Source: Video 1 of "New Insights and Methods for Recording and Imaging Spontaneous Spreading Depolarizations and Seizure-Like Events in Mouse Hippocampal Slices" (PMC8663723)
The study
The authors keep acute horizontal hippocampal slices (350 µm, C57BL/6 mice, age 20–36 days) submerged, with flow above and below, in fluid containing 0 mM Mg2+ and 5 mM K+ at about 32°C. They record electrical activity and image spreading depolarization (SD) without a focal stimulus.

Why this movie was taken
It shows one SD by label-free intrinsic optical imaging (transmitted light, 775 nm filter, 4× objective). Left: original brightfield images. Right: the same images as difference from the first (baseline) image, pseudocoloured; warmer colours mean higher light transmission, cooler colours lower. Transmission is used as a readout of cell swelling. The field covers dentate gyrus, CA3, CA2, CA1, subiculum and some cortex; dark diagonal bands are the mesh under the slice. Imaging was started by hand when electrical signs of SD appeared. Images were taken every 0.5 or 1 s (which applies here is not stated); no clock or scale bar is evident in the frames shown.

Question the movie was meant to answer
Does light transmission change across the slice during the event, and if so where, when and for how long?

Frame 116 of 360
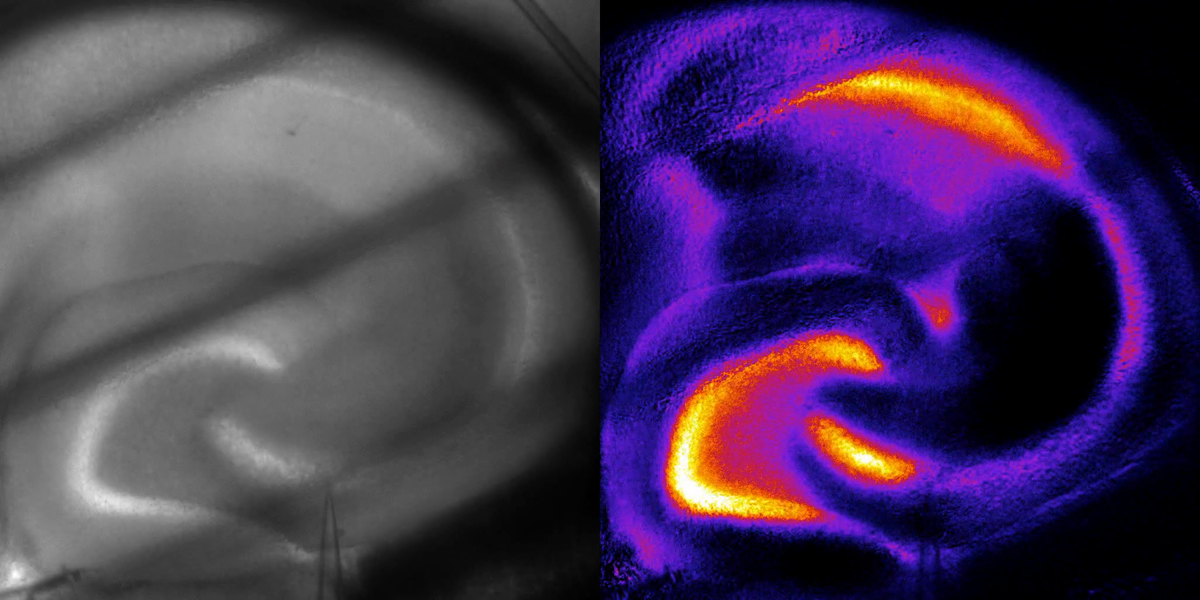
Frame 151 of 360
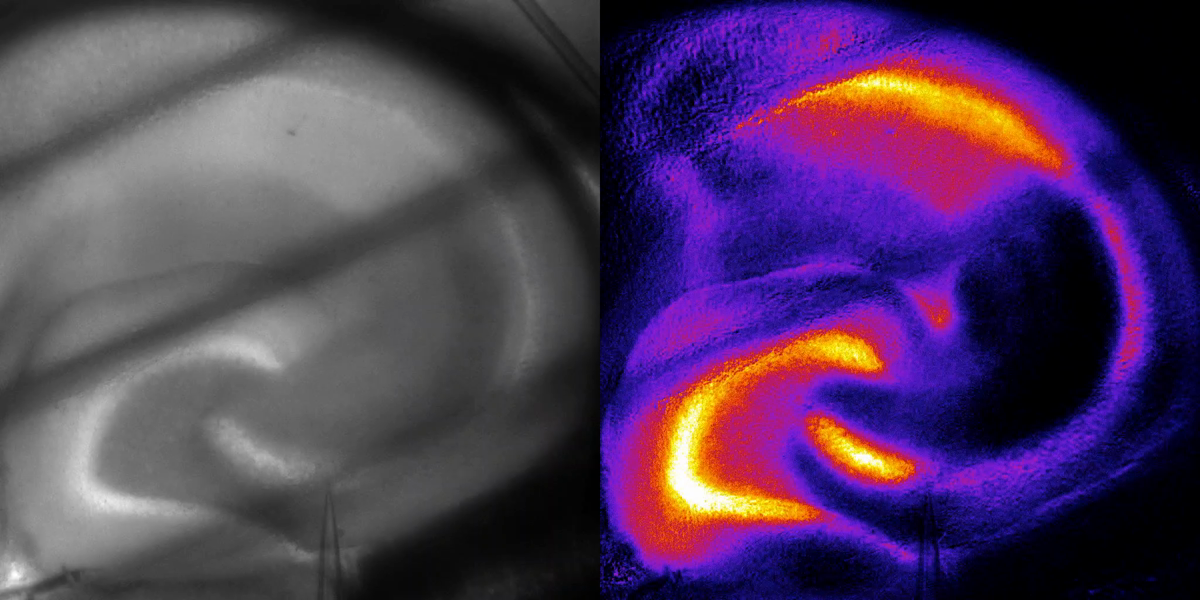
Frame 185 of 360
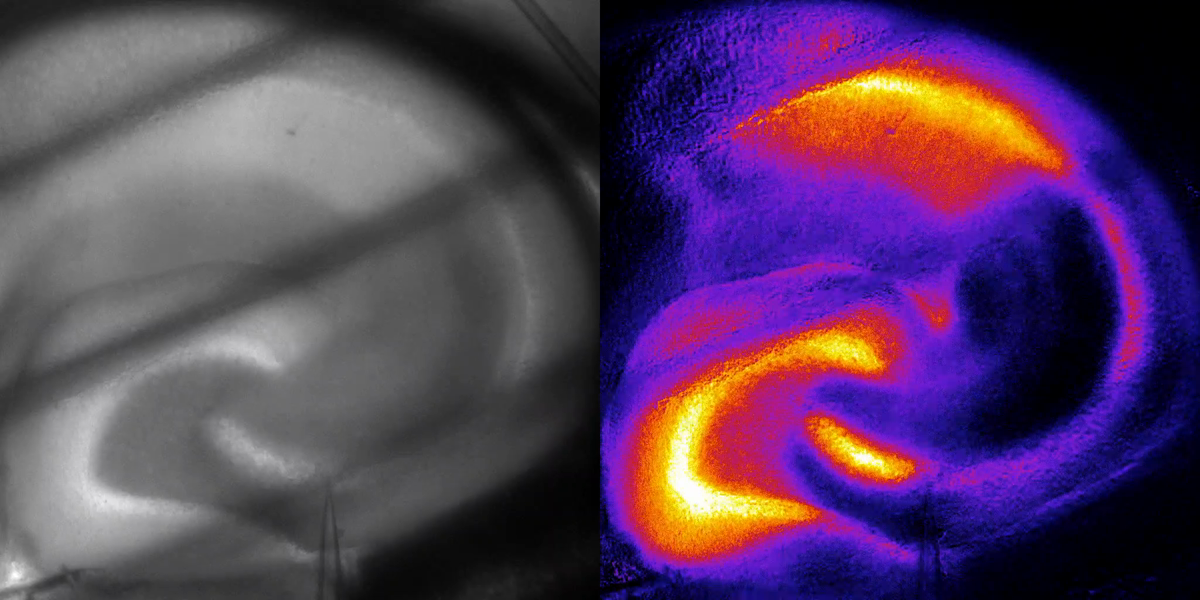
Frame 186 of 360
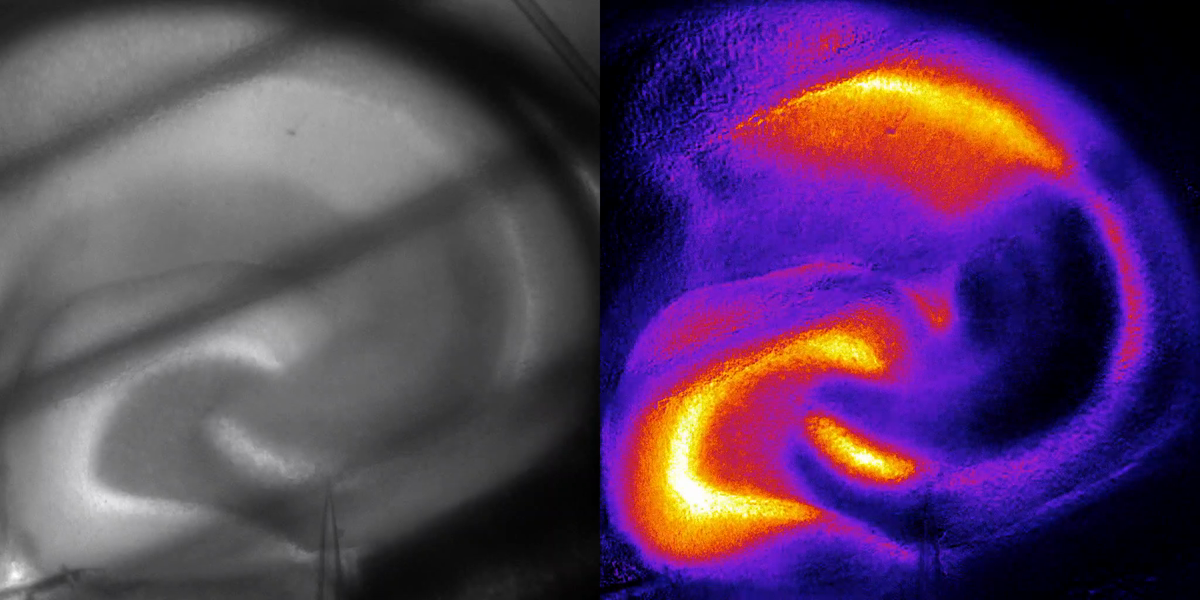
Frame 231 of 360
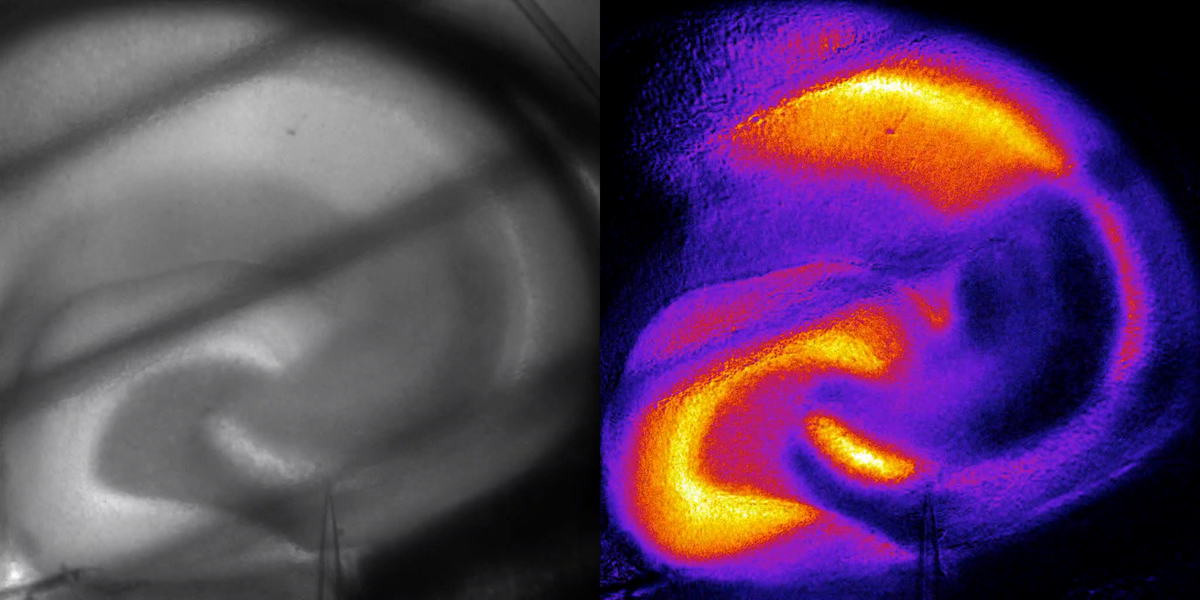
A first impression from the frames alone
Slow second rise in dendritic layers after the front has gone, confined to laminae. Seen: after the first rise and fall, dendritic layers brighten again over tens to hundreds of frames without a sharp travelling edge. In CA1 this ends as a sharply bounded wedge between the cell-body strip and the deeper layer near the fissure, which stays low. It begins while the dentate front is finishing or has just finished. Its earliest CA1 part seems to be the corner nearest the bend, so a weak order hidden in the slow rise is not excluded. Known: dendritic beading during spreading depolarization can reverse, and swelling usually raises transmission. Inference: bead resolution may unmask lasting dendritic or astrocytic swelling, or a separate delayed astrocyte swelling may be developing. A single swell-and-recover process does not predict rise, fall and second rise in the same layer.

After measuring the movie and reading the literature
Brain layers slowly brighten again after depolarization wave
After a wave of depolarization crosses a mouse hippocampal slice, the dendrite layers brighten, fade and slowly brighten again over about a minute or more; the source paper already reports this second brightening, and in this one slice it does not follow the wave by one fixed delay everywhere.

When spreading depolarization sweeps this slice, the neuropil brightens at the front, dims, and then brightens again far more slowly. The first reader saw this correctly. In raw brightfield, CA1 stratum radiatum peaks near 40 % above baseline, falls to 7-14 % and climbs to 32-34 %. Dentate molecular layer falls almost to baseline, climbs to 35-42 % near frame 211 and then decays. Noise is below 0.3 %. The presumed bath darkens meanwhile, the electrode is still, and the 2-pixel tissue shift predicts at most 1.8 %; correcting for drift in two ways keeps the rise. Focus drift cannot be tested.

Parts of the description fail. The second rise is not confined to the named laminae: 1861 of 2640 front-crossed blocks show it. The CA1 wedge is a graded step, from about 22 % to 8 %. The corner near the bend is not first; it starts from a higher trough than CA1 further along.

Mechanism is untested. The account I favour, at 40 %, is swelling that raises transmission combined with a scattering change, perhaps dendritic beading, that lowers it and then resolves. Only CA3 dendrites go below baseline under every correction, so only there is a process beyond swelling and recovery required. Literature supports the optics and minutes-long bead recovery, but beading in ischaemic slices keeps growing, and delayed swelling or organelle recovery fit as well.

The phenomenon is not new. The paper states that a drop is followed by a secondary increase in the granule cell and molecular layers, also in CA3 and CA1, with unclear correlates. It plots it in Figs 5B2 and 6A2 and prints this sequence in Fig 3C2. A related secondary increase follows hypoxic spreading depolarization in rat slices (PMC3430631).

What I did not find reported is timing against the front. In this one event, CA3 dendrites are invaded first yet reach half-rise later than the dentate crest median in 45 of 45 blocks, with and without bath correction. Only 19595 of 63521 well-separated block pairs keep the front's order. Three results count against a strong reading: an absolute onset threshold gives nearly equal CA3 and crest times after bath correction (98 and 97), two thirds of pairs then keep front order, and the lower blade follows the front throughout. The reversed order within CA1 that I first reported vanished on correction and is withdrawn. So a single fixed delay to half-rise is unlikely here, but when the rise starts is unresolved. It needs the uncompressed stacks of the other imaged slices.

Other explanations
Mechanisms 1-2 are untested here.
1. Delayed swelling of astrocytes (or neurons). For: slow, edge-free, in most neuropil. Against: not measured; a related secondary reflectance rise was longer lasting, not absent, after glial poisoning (PMC3430631; reflectance, hypoxia). About 30 %.
2. Slow return of organelle or mitochondrial scattering. For: PMC3430631 offers metabolic recovery for its phase 4. Against: no wavelength or metabolic data here. About 15 %.
3. After-discharges during recovery. For: seen in Figs 1D, 2C, 3A2. Against: seizure-like events change light only about 2-4 %, against 20-35 points here. About 5 %.
4. Slice-wide thickness change. For: broad; the speck drifts about 2 px. Against: cortex hardly changes (5.0 to 6.8 %) and the CA1 cell-body layer falls by the end. About 7 %.
5. Lamp, focus or motion artefact. Lamp and in-plane motion refuted as main cause; focus not testable. About 3 %.

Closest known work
Nearest: PMC8663723 (opened; source) reports the same second rise in words and traces and prints this movie. Left over: only layer profile and timing against the front.
PMC3430631 (opened): hypoxic SD in rat CA1 radiatum; optical rise, recovery, slow moderate secondary increase ('phase 4'), attributed to dendritic structural change or metabolic recovery. Same shape; differs in reflectance geometry, trigger and longer time scale.
PMC8536653 (opened, review): swelling at the front raises, later beading lowers transmittance; ischaemic slices, no second rise in passages read.
PMC3137632 (opened): bead formation and recovery in under 3 min in vivo; no matched optical second rise in passages read.
PMC5736969 (opened): anoxic depolarization, transmittance up then down.
PMC8094470 (opened): compares SD optical signals; no second rise in passages read.
PMC4790933 (search result only): model in which glia swell more than neurons.

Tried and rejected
- Lamp, in-plane motion and saturation as cause: rejected.
- Fixed-delay second wave: rejected for half-rise across regions; lower ML is the exception; inconclusive for onset.
- Start at the CA1 bend corner: not supported.
- My earlier 'mildly reversed order in CA1': withdrawn, -0.64 falls to -0.06 after bath correction.
- My earlier 'crest ML below baseline': withdrawn, sign depends on correction.
- Confinement to named laminae: rejected.
- Single-frame onsets: not trusted because of 30-frame codec steps; keyframes used.
- First registration script failed and was rerun with a 2 px control, recovered exactly.

